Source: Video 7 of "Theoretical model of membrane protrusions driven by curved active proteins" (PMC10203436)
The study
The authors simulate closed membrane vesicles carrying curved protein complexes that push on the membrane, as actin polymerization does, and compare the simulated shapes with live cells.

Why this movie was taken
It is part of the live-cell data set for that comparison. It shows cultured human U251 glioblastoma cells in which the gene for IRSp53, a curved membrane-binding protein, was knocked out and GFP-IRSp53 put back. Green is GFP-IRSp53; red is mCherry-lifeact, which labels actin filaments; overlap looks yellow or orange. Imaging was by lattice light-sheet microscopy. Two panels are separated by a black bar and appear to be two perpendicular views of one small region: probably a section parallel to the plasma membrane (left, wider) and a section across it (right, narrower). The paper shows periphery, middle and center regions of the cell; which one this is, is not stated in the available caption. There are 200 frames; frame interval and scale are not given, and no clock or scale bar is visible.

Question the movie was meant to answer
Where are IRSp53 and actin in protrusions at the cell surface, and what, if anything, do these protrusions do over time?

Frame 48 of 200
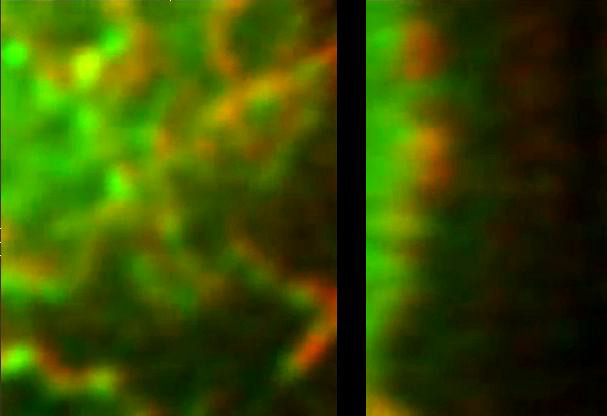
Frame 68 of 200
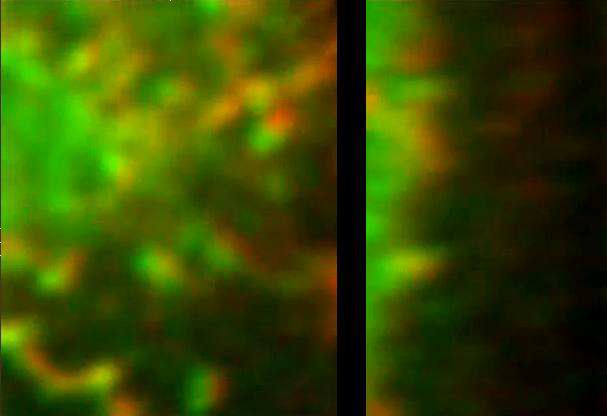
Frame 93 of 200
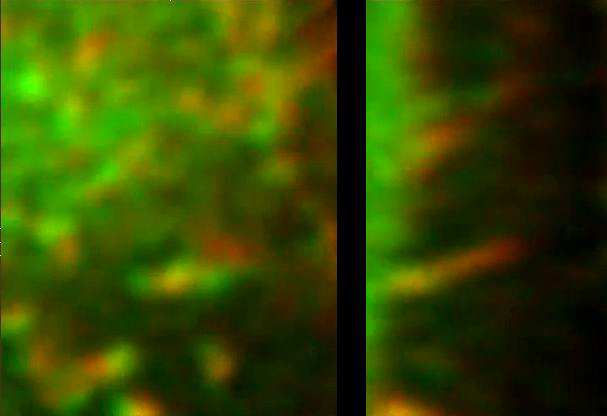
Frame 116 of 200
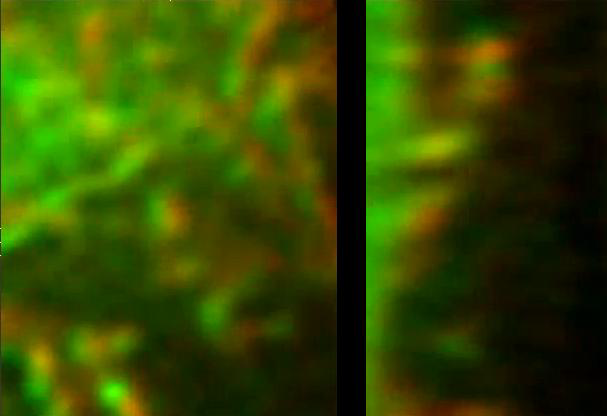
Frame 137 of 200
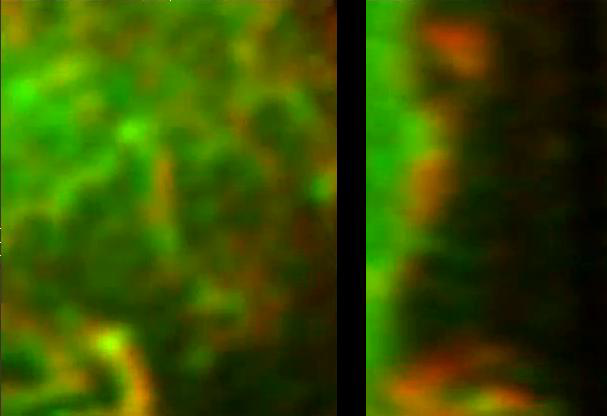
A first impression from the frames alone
Recurring IRSp53-actin-IRSp53 motif: actin in the middle, IRSp53 at both ends. Seen: three assemblies at different places and times share one arrangement, with an actin-rich middle between two IRSp53-rich ends. In the rod the arrangement is clear at about 137 and is less symmetrical later. The end-middle-end symmetry cannot be made by a simple shift between channels. Established: the IRSp53 I-BAR domain favours outward-curved membrane. Inference: these may be short ridges whose ends are curved in two directions and concentrate IRSp53, while the straighter crest carries actin. This gives the curved-protein model a specific geometric prediction. Alternatives are two protrusion feet joined by a bundle, or a bent finger entering and leaving the section.

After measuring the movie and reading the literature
Green-red-green strands: a colour pattern, no shared motif
Two of three surface strands do look green-red-green, but one because the membrane-bending protein IRSp53 collects at its ends and the other because actin stops short of an end, and none of the three has both, so they do not show a shared IRSp53-actin-IRSp53 structure.

The decisive tests, three-dimensional shape and IRSp53 per unit of membrane, cannot be run: there is no membrane marker or volume. What can be tested is whether three strands share one plan, with actin in the middle and IRSp53 at both ends.

The green-red-green colour is real. It is present in 7 of 8 measured frames of the corner strand and 11 of 21 of the rod, or 17 of 21 after channel correction; at the finger's foot it is weak, 5 of 12, or 1 after correction. But colour is a ratio. Judged by amounts, no scored frame of any strand has IRSp53 raised at both ends and actin raised in the middle: 0 of 8, 0 of 12 and 0 of 21.

The three differ. The corner strand carries two compact IRSp53 spots, 2.7- and 2.2-fold above its middle, in 60 of 60 frames; its actin runs through both and is middle-peaked in only 1 (ends were placed at GFP maxima). Independent tracing recovered the raised ends in 8 of 12 samples. At the finger's foot IRSp53 peaks in the middle in 11 of 12 frames, and another red tail continues beyond. In the rod IRSp53 is almost flat, while actin falls off at the lower end.

Across automatic traces the full motif occurs in 1 of 227 here and 1 of 144 in Movie 8, fewer than with actin from a mismatched time (3-8 and 4-10). Against this reading, the ratio pattern is commoner than its colour-swapped form (41 v 27; 31 v 13), although mismatched controls show the same bias, and repeated sampling of strands makes counts non-independent. A red-green displacement of about 9 pixels is unexplained; correcting it leaves the main conclusion unchanged.

The source supplement ties this movie to Figure 9F, which displays the corner strand and a finger with green near base and tip and a red shaft. Panel E shows the same green tip on a red shaft. The authors report strong IRSp53 at tips and fragmented IRSp53 lower down. Ordinary fingers, bent, tilted or lying flat, are therefore the simplest cause; this is inference. Two feet joined by a bundle fit the corner strand equally. IRSp53 I-BAR can form rich and bare stretches on tubes, and IRSp53 is recruited to saddle-curved membrane, so curved ridge ends remain conceivable for that one strand.

Verdict: one strand with IRSp53-rich ends; colour pattern in two; shared motif and curvature mechanism not supported.

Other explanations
1. Short ridges whose doubly curved ends collect IRSp53 (first reader): needs 3D shape and a membrane marker, neither available. Only A has IRSp53-rich ends, and its actin is not concentrated on the crest. About 10% for A, under 5% as a shared rule.
2. Two feet or IRSp53 clusters joined by an actin bundle: fits A as well as a bent finger does; about 25%; not separable here.
3. Channel displacement (~9 px): can account for red lying to one side of a strand and weakens B's colour pattern (5 to 1 of 12), but does not create A's puncta and strengthens C's (11 to 17 of 21).
4. Chance pairing of patchy labels: the overall rate of the pattern does not exceed mismatched-time nulls, but this does not explain its persistence in A or C.
5. More membrane rather than enriched IRSp53 at A's puncta: cannot be excluded.

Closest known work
Nearest: PMC10203436 (opened), the source: same strand shown in Figure 9F, IRSp53 at tips and fragmented lower down. Left over: A's two-ended puncta over 60 frames, not described there.
PMC6385187 (passages opened): full-length IRSp53 lies at the lateral edges of filopodia beside a central actin core, closer to actin at tips. Same: non-uniform IRSp53 and actin in one finger. Differs: lateral, not end-middle-end.
PMC4634128 (passages opened): the IRSp53 I-BAR domain separates into protein-rich and nearly bare stretches along membrane tubes. Same: uneven IRSp53 along one tube. Differs: reconstituted, no actin, not at ends.
PMC8185649 (passages opened): WAVE recruits IRSp53 to saddle-curved membrane; nearest support for the first reader's idea. Differs: lamellipodia and transcellular tunnels.
PMC2682576 (search abstract only): I-BAR and actin in filopodia; background.

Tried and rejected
Profiles of A, B, C with and without channel shift; dense test of A; automatic tracing with colour-swap and several mismatched-time nulls, with A as positive control. Acquisition lag did not remove the channel displacement. Vesicles failed as registration markers. My first draft credited B and C to chance; withdrawn for C because its colour pattern persists. Searches returned no IRSp53-actin-IRSp53 ridge motif.

